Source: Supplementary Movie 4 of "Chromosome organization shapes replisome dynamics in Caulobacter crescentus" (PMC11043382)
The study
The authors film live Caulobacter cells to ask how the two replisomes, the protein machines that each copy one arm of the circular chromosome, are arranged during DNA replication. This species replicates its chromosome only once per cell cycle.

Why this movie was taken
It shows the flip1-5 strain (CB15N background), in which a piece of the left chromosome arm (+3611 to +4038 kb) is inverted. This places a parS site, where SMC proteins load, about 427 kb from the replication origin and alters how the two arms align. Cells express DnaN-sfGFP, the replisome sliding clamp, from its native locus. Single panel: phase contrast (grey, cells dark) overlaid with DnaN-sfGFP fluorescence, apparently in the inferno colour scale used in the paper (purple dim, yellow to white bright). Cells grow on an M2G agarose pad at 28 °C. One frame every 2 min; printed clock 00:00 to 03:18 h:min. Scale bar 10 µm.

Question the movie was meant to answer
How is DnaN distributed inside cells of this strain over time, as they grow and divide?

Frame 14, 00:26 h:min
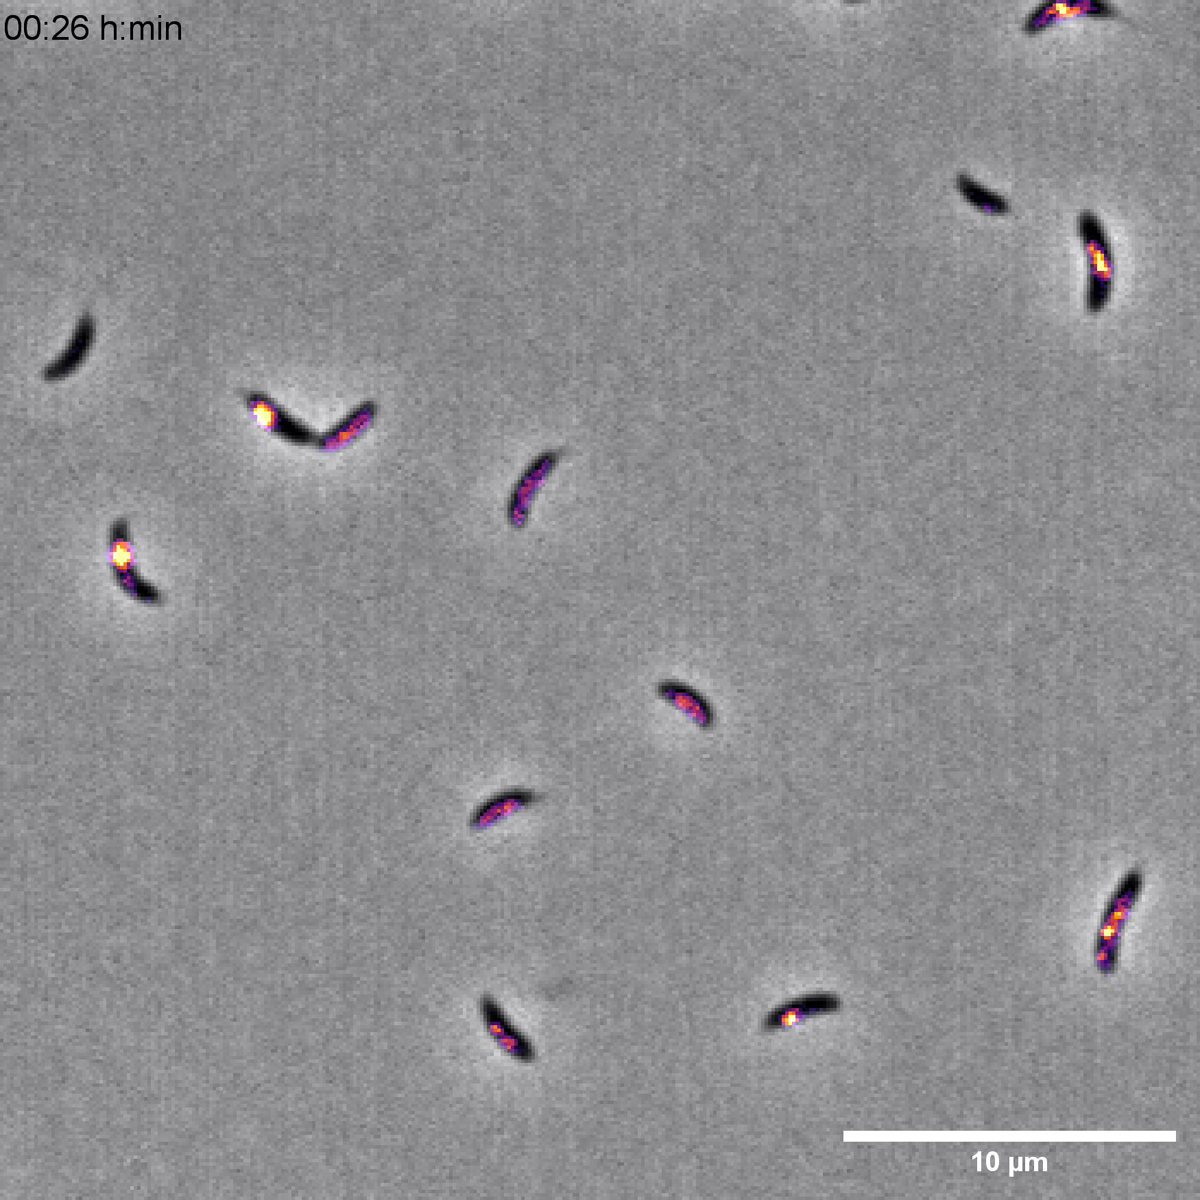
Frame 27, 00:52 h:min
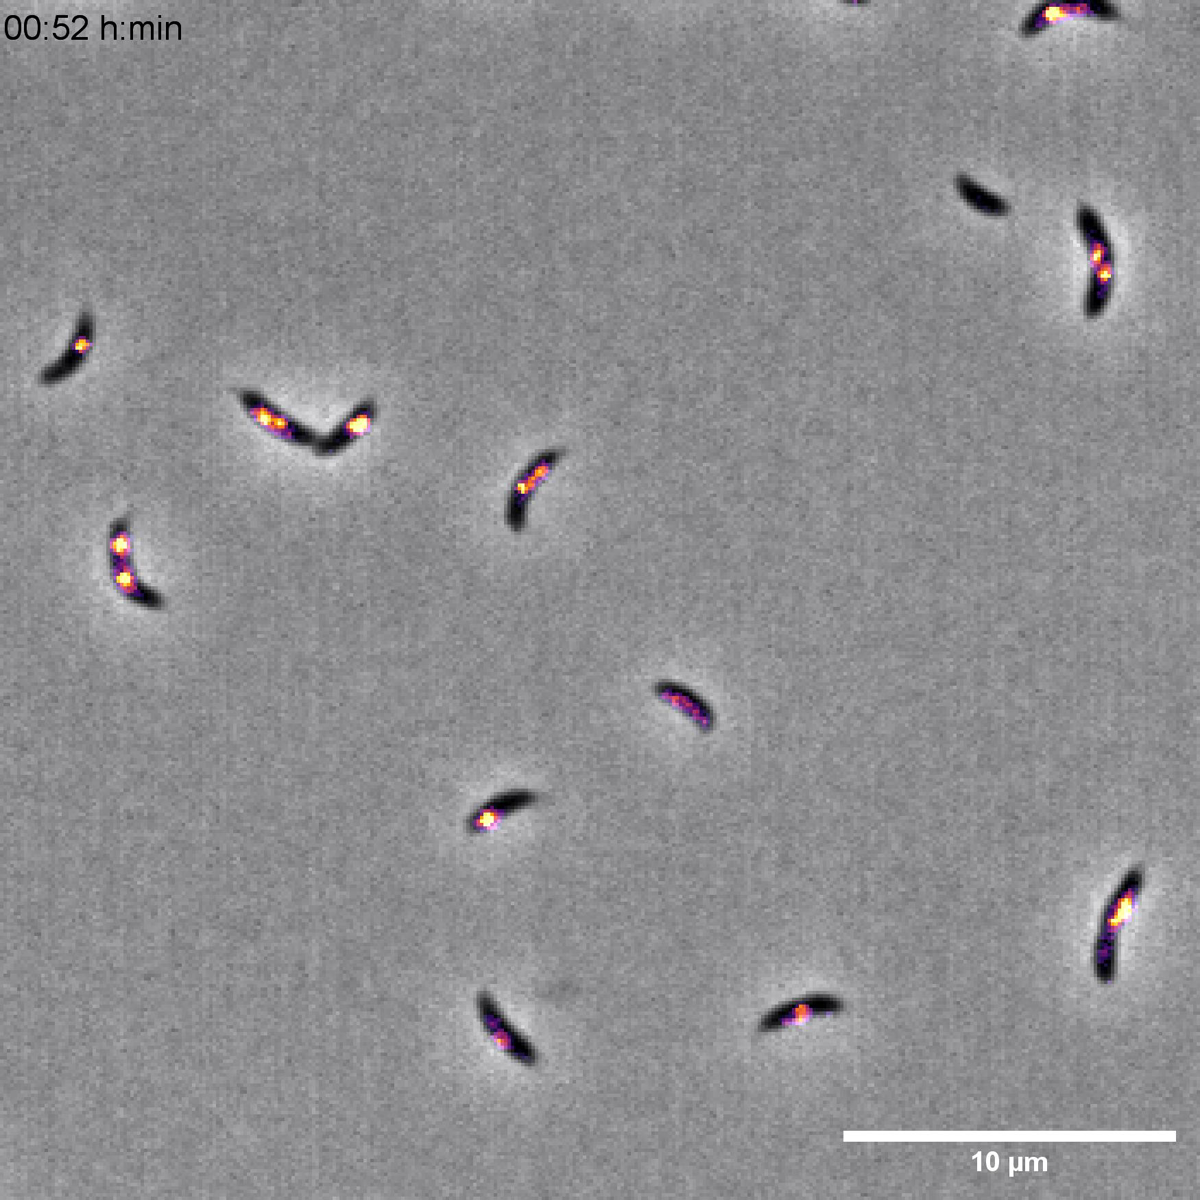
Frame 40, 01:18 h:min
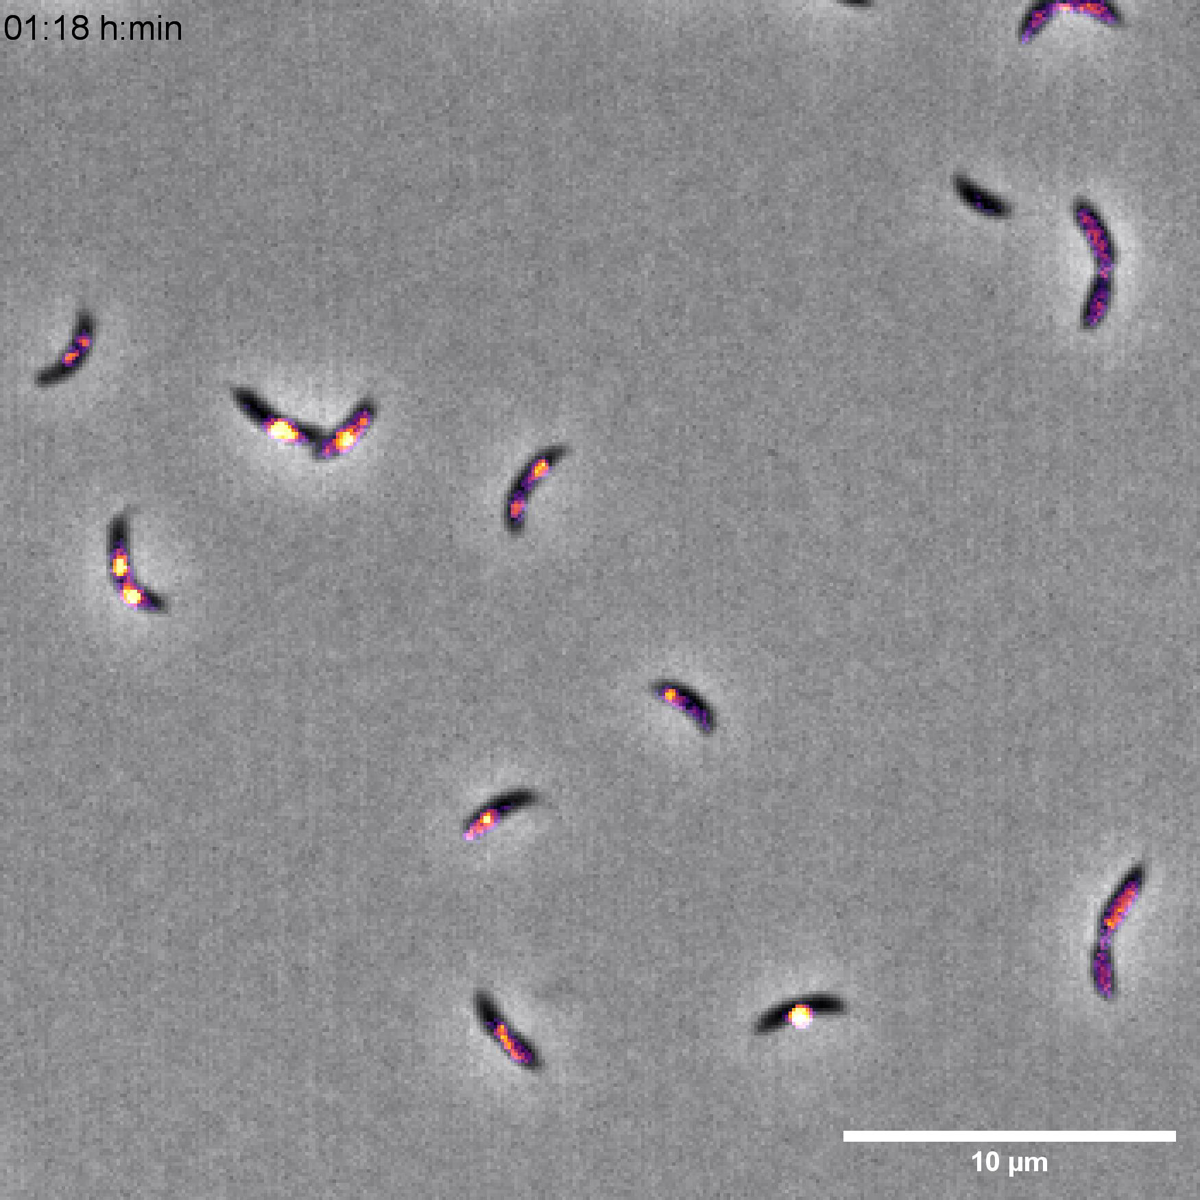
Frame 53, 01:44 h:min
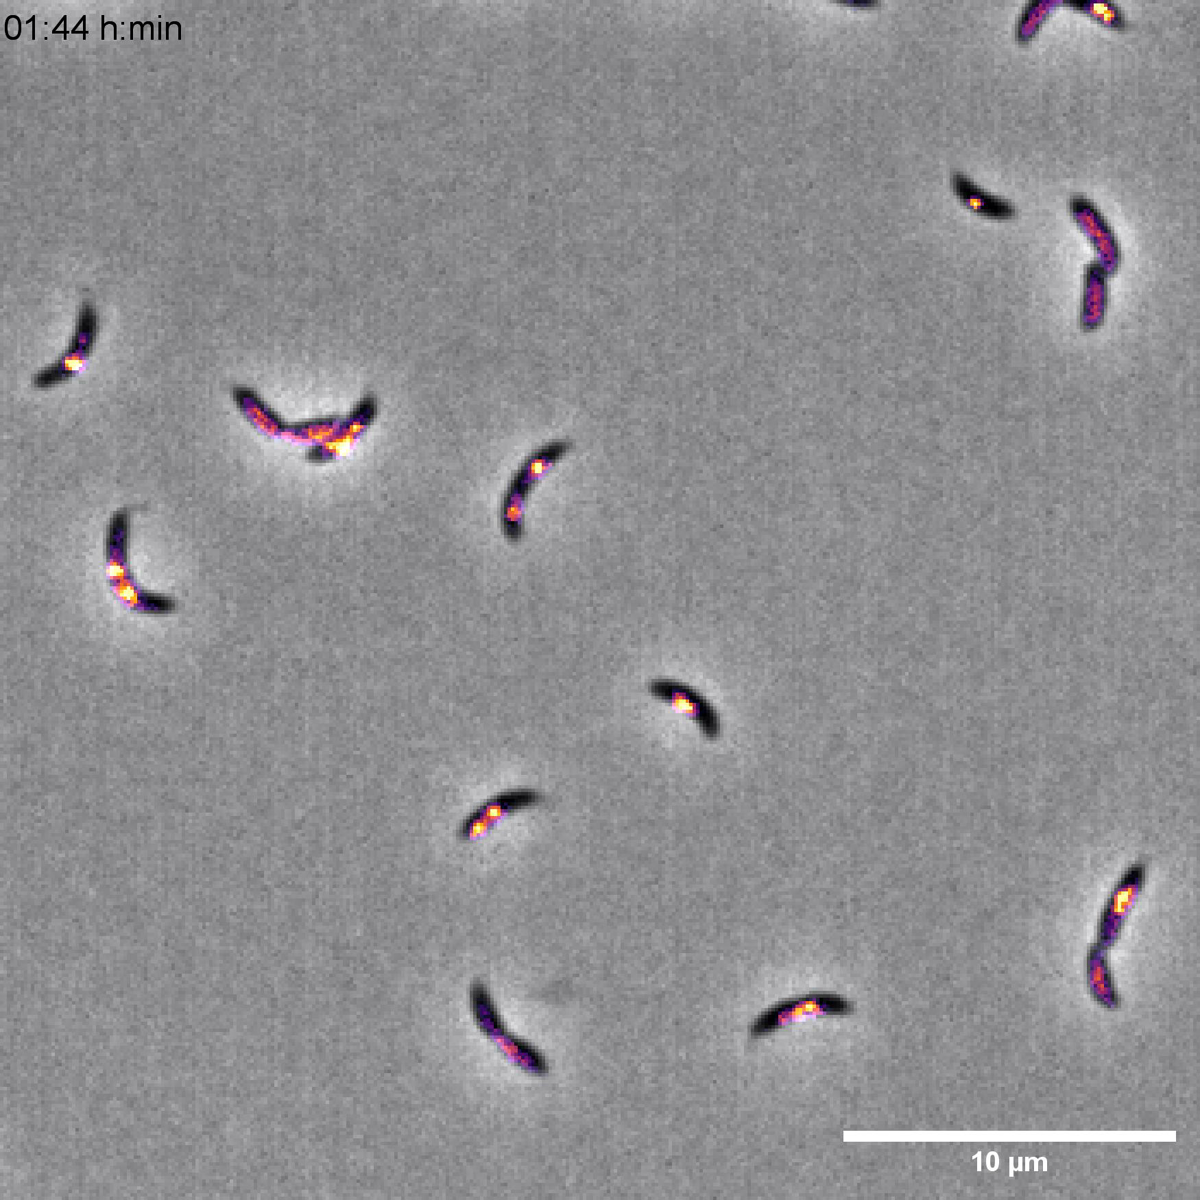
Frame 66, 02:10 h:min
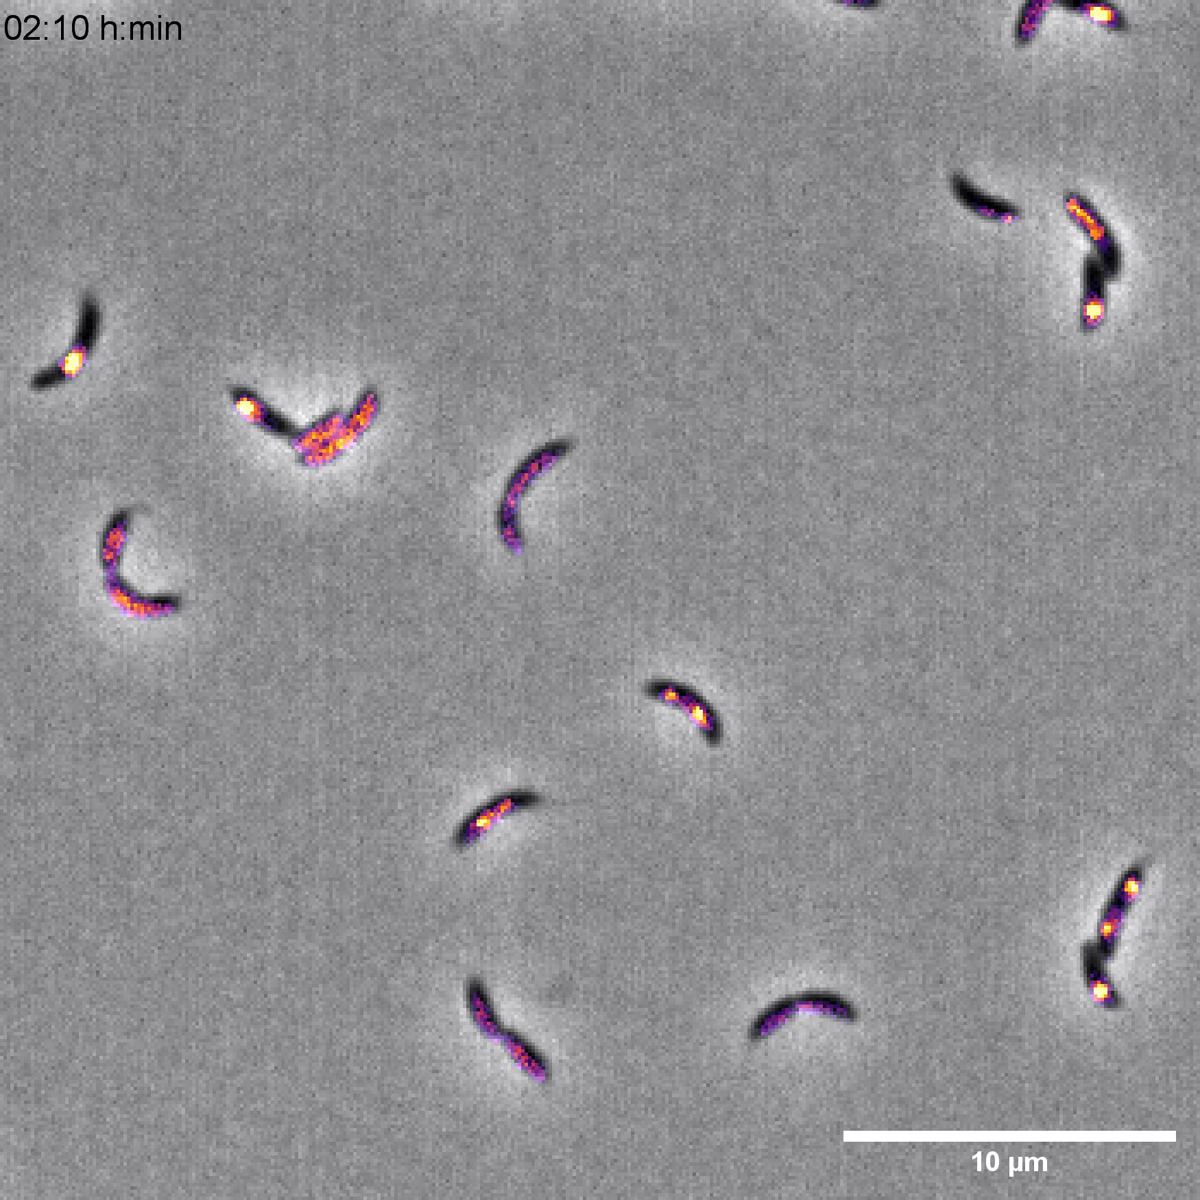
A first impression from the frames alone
Replisomes often first separate near the time a fork should copy the relocated parS, and one moves back toward the old pole. Seen: the bent cell's focus appears at 00:24-00:26 and resolves into two by about 00:44. From that start, one focus shifts slightly toward the stalk-bearing pole, while the other moves away and later comes close to the opposite pole. The V's first half and the central curved cell first elongate or split roughly 12-20 min after initiation. Estimate: each arm is about 2 Mb and a round here takes about 80-95 min, so a fork moving at constant speed would cover 427 kb in about 17-20 min. Known: in Caulobacter, ParB-bound parS is the centromere anchored at the pole, and a new parS copy is moved by ParA. Inference: loss of arm alignment may not be the only cause. The left replisome may approach the pole-anchored parS and then follow the newly copied parS across the cell, while the right replisome lags. The short central cell split later, about 40 min after starting, so the timing is not strict.

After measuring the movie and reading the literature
Moved centromere: some replication forks split late, one poleward
In a strain whose bacterial centromere was moved away from the replication origin, the DNA-copying spot split in 8 of 15 followed rounds, usually well after copying began, and in 6 of those one part lay nearer the old cell pole than the starting point; what causes this was not tested.

What could not be tested comes first. No movie of flip1-5 labels parS, ParB or the origin, and ParA was not blocked, so the cause cannot be told.

In this strain the centromere parS lies 427 kb from the origin. The reader saw the replisome focus split near the time a fork should copy parS, with one focus moving back toward the old pole.

The bent cell does this. A focus forms at 00:26, 1.0 µm from the stalked pole; 18 min later there are two, at about 0.55 and 1.55 µm. The outer one later reaches the far half and both merge at division.

Across the movie the claim narrows. Of 15 rounds, 8 split, and in 6 the near focus lies at least 0.18 µm poleward of the start. WT gave no splits in 17 rounds with this measure, which misses dim foci. In delta-smc 4 of 9 split and 1 went poleward. In the SSB movie of flip1-5, 6 of 7 rounds split but only 2 went poleward and 3 went outward.

Timing speaks against the reader. Only 2 of 15 DnaN rounds and 2 of 7 SSB rounds first split between 12 and 22 min; DnaN onsets run from 16 to 50 min and the SSB median is about 41. Copying time is close to the earliest onset, not the usual one. Of the named parallels, the V's first half did not split and the central curved cell did so only after 36 min.

Replication starts further from the old pole in flip1-5 (0.66 vs 0.45 µm, 18 and 17 rounds, p=0.0004), and SSB agrees (0.86 vs 0.59, p=0.016). These are single fields with an inferred pole.

My preferred inference is geometric: with parS at the pole, one fork travels back to it and the other leaves. Rounds starting deep went poleward in 5 of 7 cases, others in 1 of 8, but SSB does not follow this (0 of 3, 2 of 4). Lost arm alignment alone, or release when parS is copied, remain open. Pulling by parS is not supported: the near focus stays near the old pole.

The source reports the splitting and attributes it to lost alignment. Its Fig. 4c already displays off-pole starts with poleward branches. Its Fig. 4e plots an early lag relative to WT that the text does not discuss. Segregation waiting for parS is known, as is repositioning of moved parS in Caulobacter. What remains is a modest set of counts on a known strain.

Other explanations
1. Copying of parS gates the split and ParA-driven parS pulls the left replisome (reader's idea): about 20%, mostly for gating, little for pulling. For: few early splits (1 of 15 DnaN and 1 of 7 SSB before 18 min, both at 16). Source Fig. 4e read by eye: two-focus flip1-5 cells about 4, 2, 7, 22% in the first four 5% bins versus WT about 6, 12, 16, 33%, overtaking from about 25%; 427 kb of 2.02 Mb is 21%. Against: onsets reach 50-90 min; SSB median about 41; only 2 of 15 DnaN rounds fall within 12-22 min; the near focus stays near the old pole. An uncleaned pass also gave one SSB onset at 6 min and two DnaN at 0, likely neighbour halves.
A milder version explains the Fig. 4e lag alone: WT's early dim DnaN needs rapid segregation, which must wait for parS here.

2. Loss of inter-arm alignment alone (source): about 25%. For: delta-smc also splits, 4 of 9, at 0-54 min. Against: delta-smc shows poleward shift in 1 of 9 and its start position does not differ from WT (p=0.45, n=10, weak).

3. Fork-transcription conflict on the inverted arm (source Discussion): about 7%; predicts lag of one fork, not the deeper start.

4. Residual DnaN or tracking artefact: about 3%. SSB splits in 6 of 7 flip1-5 rounds; WT DnaN 0 of 17. But the poleward shift itself rests mainly on DnaN, and two of six cases are at the 2-pixel limit.

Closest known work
Nearest opened: PMC11043382 (source), same strain, same splitting, kymographs displaying the pattern. Left as new: only the measured start offset, the poleward counts and the comparison of the plotted lag with parS distance.
PMC5583512 (passages): made Flip 1-5; alignment starts at moved parS; non-replicating cells, no replisome films.
PMC5815017 (passages): same strain, ParB permissive zone follows moved parS; no replisomes.
PMC6667618 (passages): parS must be copied before segregation starts; movement by DnaA/ParA, no inversion.
PMC10120649 (passages): same delay in its abstract; no fork tracks.
PMC5098823 (passages): Pseudomonas parS at distance; cites repositioning of loci with ectopic parS in Caulobacter; no forks.
PMC3778016 (passages): Myxococcus replisomes track independently from a subpolar start; parS not moved.
PMC5293282 (reference passage only): replisomes stay close in other bacteria; not informative on parS.
PMC2288635 (abstract only): E. coli sister replisomes separate and return.
PMC2563096, PMC3874844: recalled leads on Caulobacter parS relocation, not openable.

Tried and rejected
Split at a fixed 17-20 min: rejected (2 of 15 DnaN rounds within 12-22 min). Following of parS across the cell by the near focus: not seen, and fork identity (left or right) is unknown. 'Repeats in SSB' for the poleward geometry: narrowed to 2 of 7. Start-depth relation: fails in SSB. First automatic pass gave onsets at 0 min from neighbouring halves; three such late rounds were dropped from the final set, the V cell was kept. Whether a given cell counts as split depends on threshold (8 of 15, 7 of 13 and 11 of 18 in different passes; cell 2 changes). My detector misses WT dim foci, so WT 0 of 17 does not contradict the paper's 85% early dim signals. SSB spread measure not used, background dominated.

